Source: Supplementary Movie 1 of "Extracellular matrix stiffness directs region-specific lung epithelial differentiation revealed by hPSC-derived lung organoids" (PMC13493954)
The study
The authors turn H1 human embryonic stem cells into lung progenitors, embed these in GelMA (modified gelatin) hydrogels of three stiffnesses (G30 about 3 kPa, G60 about 6 kPa, G90 about 11 kPa), differentiate them into airway or alveolar organoids, and test whether stiffness affects which epithelial cells form and how they function.

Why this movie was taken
It belongs to a set of three, one per stiffness, used to examine cilia on airway organoids. This one is the softest gel, G30. Organoids kept more than 30 days in airway medium were released from the gel with collagenase and filmed live in a glass-bottom dish at 37 °C. Single bright-field view, no fluorescent marker; grey levels show only optical contrast. The methods give 130 frames per second; the file contains many repeated frames, so its distinct frames may be more widely spaced. The printed clock runs from 0 to about 12.4 s. Scale bar 5 µm.

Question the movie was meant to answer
Is there ciliary movement on the organoid surface in this condition, and if so where, how fast, how regular and how large is it?

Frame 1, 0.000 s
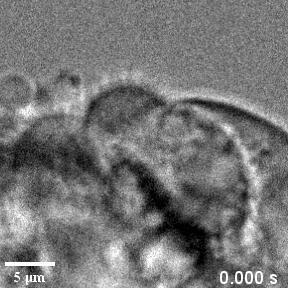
The margin of an airway organoid is being filmed here: an epithelium grown from human embryonic stem cells in the softest gel, now freed from it and facing warm medium. Airway epithelium normally combines basal, secretory and multiciliated cells. Each multiciliated cell carries a hundred or more apical cilia, up to about 7 µm long, whose dynein motors slide microtubule doublets to bend the shaft, about 12–15 times a second in healthy human lung (PMC9435381), moving mucus along. The movie asks whether cells matured in about 3 kPa gel have built such working machinery, and how fast, regular and wide its stroke is.

At this instant the epithelium shows rounded cells or cell domes, roughly 8–15 µm across, bulging into the medium. The tallest dome carries a short fringe of radial projections, about 2 µm high and already faintly visible, while its large neighbour's edge looks smooth. In the notch between this dome and a lower one, pale upright streaks rise about 3 µm toward a few small dark bodies, and a round vesicle of about 3 µm sits beside them, perhaps a bleb or shed material. Fringe and streaks are the places where cilia could be; shafts of full airway length are not seen. One frame cannot show beating, and the deeper tissue is too thick to assign cell types.

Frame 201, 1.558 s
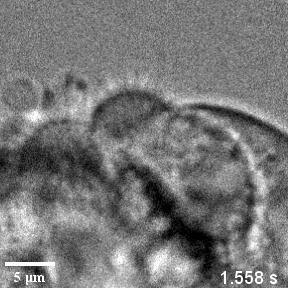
Part of this margin is already beating. While the dome and large granular cell ride along unshaken, the round vesicle beside them trembles about 7.8 times a second, by about 0.07 µm, and the top of the low dome under it shakes at the same rate. The pale streaks in the notch fluctuate at about 7.6 Hz, with a weaker component near 3 Hz, and the deeper tissue under the vesicle flickers at about 4 Hz. Shaking confined to a few micrometres cannot be stage vibration, and epithelial cells have no other obvious motor working at this pace, so cilia close by probably drive it, although no single shaft is resolved.

The dome's own fringe behaves differently. Its projections, about 2 µm tall, hold their places with no bend or sweep, so they are probably microvilli or immotile cilia.

The whole margin is almost still for the first half second, then drifts about 0.7 µm at a steady pace with contacts intact. Such slow carriage fits settling, fluid flow or stage drift.

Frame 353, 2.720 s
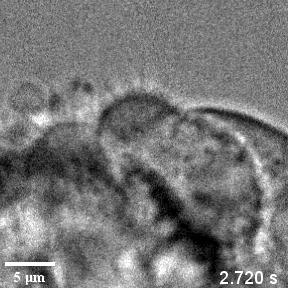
The rhythmic shaking beside the dome continues and grows. The round vesicle now swings about 0.14 µm along the surface some 7.7 times a second, twice as far as before, while the large cell shows no such tremor. The notch streaks fluctuate at about 4.4 Hz and again near 7.8 Hz. Two rates in so small a space suggest that more than one ciliary patch contributes, or that a slow beat carries a strong second harmonic. The rates lie below the 12–15 Hz of healthy human lung (PMC9435381), as might be expected of immature or loaded cilia, though that is a guess.

The dome's fringe still stands without a consistent lean or sweep, so the active cilia are probably on a neighbouring surface in or under the notch.

The epithelium is carried about 0.8 µm in 1.2 s as a single body, contacts and outlines intact. This slow drift says nothing direct about the beat.

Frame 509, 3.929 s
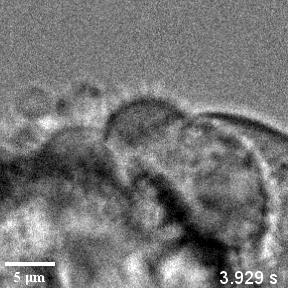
The beat beside the dome holds steady. The round vesicle keeps swinging about 0.14 µm at about 8.2 Hz, slightly faster than before, and the low dome's surface trembles at a similar rate. In the notch the streaks fluctuate at about 5 Hz and near 8 Hz, so the slower rhythm wanders more than the faster one. The deeper tissue also flickers, at about 3 Hz.

The vesicle shakes to and fro but does not advance relative to the cells or the dark bodies, so it is probably tethered by mucus or membrane. It therefore reports local force or flow without showing that anything is being cleared. The dome's projections, a few micrometres away, stay upright, which favours microvilli or immotile cilia on that cell.

The whole margin is carried a further 0.8 µm in 1.2 s without reversing, granules and curvature unchanged, so the cells show no sign of contracting.

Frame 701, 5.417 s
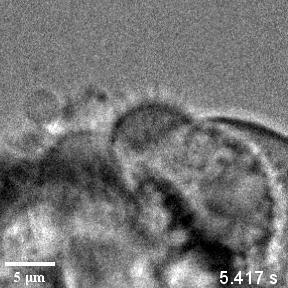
Ciliary beating now shows most clearly in the notch between the two domes. One pale upright streak brightens and dims about 4.3 times a second for more than a second, and neighbouring strips change in opposite phase, as expected when a bundle of shafts swings from side to side across the same spots. This is the best direct sign that the streaks in the notch are cilia. The stroke is small, and single shafts still cannot be followed.

The round vesicle keeps trembling at about 8.0 Hz, by about 0.10 µm, and the deeper tissue flickers at about 3.9 Hz. The dome's fringe stays in place and does not share the notch's rhythm, so adjoining surfaces of one small margin differ in motility.

The margin drifts about 0.8 µm in 1.5 s as one piece. The ring-like inclusion in the large cell keeps its sharpness, giving no sign of vesicle traffic.

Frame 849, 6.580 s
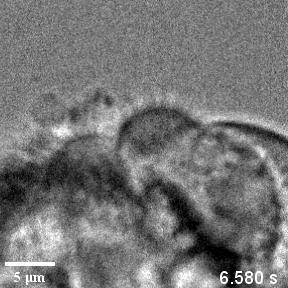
The organoid margin gives a short natural test of whether carriage mimics beating. It is carried about 0.8 µm, with a fast step from 5.6 to 6.0 s at about 1.2 µm per second and a halt of about 0.2 s before it moves on. Over the interval the round vesicle continues to tremble at about 7.6 Hz, by about 0.12 µm, while the large cell riding on the same tissue does not. The tremor is therefore local and independent of the drift.

The notch weakens: its rhythm near 4.3 Hz is now barely above background. The streaks may have swung slightly out of the focal plane or the beat may have faltered; the movie cannot tell which. The deeper tissue still flickers at about 3.4 Hz.

The dome's projections stay short and upright during the step and the halt. The ring-like inclusion and the round vesicle keep their sharpness, so there is no sign of vesicle break-up.

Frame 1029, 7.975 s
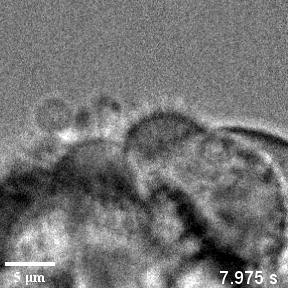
Beating beside the dome goes on, and the notch recovers. Its streaks again fluctuate at about 4.9 Hz and 8.3 Hz, and the round vesicle swings about 0.11 µm at about 8.1 Hz. The shared faster rate suggests that streaks and vesicle are coupled, either through the fluid between them or because one ciliary patch drives both. The deeper tissue loses its clear rhythm in this interval, so that beat is intermittent or poorly seen through the overlying cells.

The dome's fringe still does not bend. Its projections look unchanged while their neighbours move, so neither a blanket loss of motility nor poor temporal sampling explains the stillness; this surface probably bears microvilli or immotile cilia.

The margin is carried a bit under 1 µm in 1.4 s with contacts intact. The inclusion in the large cell stays the same, while the round vesicle's rim sharpens very gradually, fitting a slow change in depth.

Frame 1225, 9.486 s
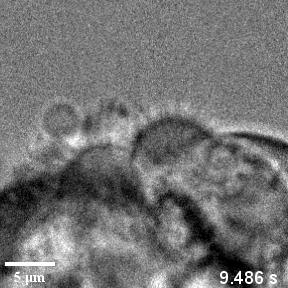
The fast rhythm slows a little. The round vesicle now swings about 0.13 µm at about 7.4 Hz, down from about 8.1 Hz, and the notch streaks follow at about 7.5 Hz. Streaks and vesicle changing rate together supports a common ciliary drive. The slower rhythm in the notch, near 4 Hz, is scarcely above background, while the deeper tissue again flickers at about 3.8 Hz. Beat rate in airway cilia generally depends on ATP, calcium and load, so small drifts of this kind are unsurprising, but nothing here shows the cause.

The dome's projections remain a row of short spikes about 2 µm tall fanning out with its curvature. Their contrast is the same as before and no spike swings, so they still read as microvilli or immotile cilia.

The margin is carried a little under 1 µm in 1.5 s with contacts and outlines intact, so nothing suggests contraction or crawling.

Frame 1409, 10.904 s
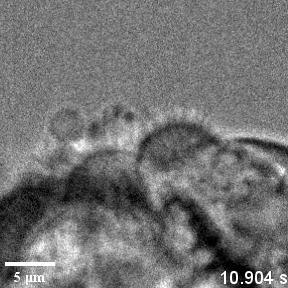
Beating continues with less effect on the vesicle. The round vesicle still trembles at about 7.9 Hz but swings only about 0.08 µm, roughly 60% of its previous range. The notch streaks fluctuate at about 4.6 Hz and 7.5 Hz, both clearly above background, so the cilia there have not stopped; the vesicle may be held more firmly or the local push may be weaker. The deeper tissue flickers at about 3.6 Hz.

The vesicle and small dark bodies keep their arrangement despite the shaking. They are probably tethered, and no net transport is seen.

The dome's projections stay about 2 µm tall without bending, which keeps microvilli or immotile cilia as the likeliest readings for that surface.

The whole margin is carried about 0.8 µm in 1.4 s at a nearly even pace, with the dome, low dome and large granular cell keeping their contacts.

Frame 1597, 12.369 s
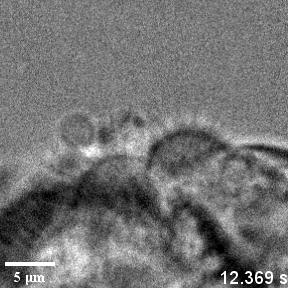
The margin is still beating locally when the movie ends. The round vesicle swings about 0.12 µm at about 7.9 Hz, and the notch streaks fluctuate near 8.1 Hz, while the slower rhythm there and in the deeper tissue has sunk to background level. Over 12.4 s the faster beat held between about 7.4 and 8.2 Hz, fairly regular; the slower one wandered from roughly 3 to 5 Hz and came and went. The vesicle moved about 0.07–0.14 µm, which measures the push on it rather than the full stroke of a cilium.

The dome's projections stayed about 2 µm tall and still throughout, so this surface probably carries microvilli or immotile cilia. The vesicles shook but kept their places, so I see beating without clearance.

The organoid was carried a little over 1 µm in this last interval, passively. One margin cannot show whether soft gel impairs multiciliated differentiation or cilia maturation; that needs the stiffer gels, more organoids and markers such as acetylated tubulin or FOXJ1.

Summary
In airway epithelium generally, multiciliated cells clear mucus by beating apical cilia up to about 7 µm long, each driven by dynein, at 12–15 Hz in healthy human lung (PMC9435381), while basal and secretory cells renew the tissue and supply the mucus. Here the margin of a soft-gel organoid, freed by collagenase, beats in patches. In the notch between two domes, upright streaks about 3 µm tall fluctuate at about 4–5 Hz and near 8 Hz. A round vesicle of about 3 µm and the low dome beneath it tremble at 7.4–8.2 Hz, and the deeper tissue under them flickers at about 3–4 Hz. The tall dome next to the notch carries a fringe about 2 µm high that stays still from start to end, and the large granular cell does not shake. The whole margin is carried about 7.5 µm, with a fast step at 5.6–6.0 s and a halt of about 0.2 s after it. Cell contacts, outlines and granules stay constant, so the cells are passengers rather than contracting or crawling.

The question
Yes, there is probably ciliary movement, but it is small and local. It lies in the notch beside the tall dome, around the vesicles and in the tissue under them. The faster beat is about 8 Hz and fairly regular; the slower is about 4 Hz, wandering between roughly 3 and 5 Hz and intermittent. It is clearest in the notch at 3.9–5.4 s, when one streak brightens and dims 4.3 times a second and its neighbours do the opposite. The vesicle is moved 0.07–0.14 µm; the stroke of a single cilium cannot be measured because shafts overlap and are not resolved. Stage vibration is unlikely, since the dome and large cell in the same field do not share the rhythm. The vesicles keep their places, so no transport is shown. In the companion movies from the two stiffer gels, rhythms stand out near 9 Hz (G60) and 7.6 Hz (G90), and in the stiffest gel the shafts are visibly longer, but single movies cannot establish an effect of stiffness.

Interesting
1. The tall dome's fringe is motionless while the notch beside it beats. A collective swing of the fringe as small as 0.03 µm would have been detected, although uncoordinated motion of single shafts could be missed. The projections may be microvilli on a non-ciliated cell or stunted, immotile cilia; I am fairly sure they are real and still, and unsure what they are. Acetylated tubulin, FOXJ1 and ezrin staining, or scanning electron microscopy, would separate these.

2. Two rates, about 4 and 8 Hz, occur within a few micrometres. They could be two cells beating independently, or one slow beat whose second harmonic shakes the vesicles. The 8 Hz part of the notch is in step with the vesicles, which suggests coupling, but the vesicles show almost no 4 Hz motion, which favours two sources. My confidence is moderate. Filming at several focal depths, with cilia labelled, would test this.

3. The margin turns steadily by about 2° as it travels, which favours the organoid itself rolling over pure stage drift. Cilia out of view might help turn it, but settling or fluid flow would do the same. Tracking beads fixed to the dish, and comparing live with fixed organoids, would distinguish these.

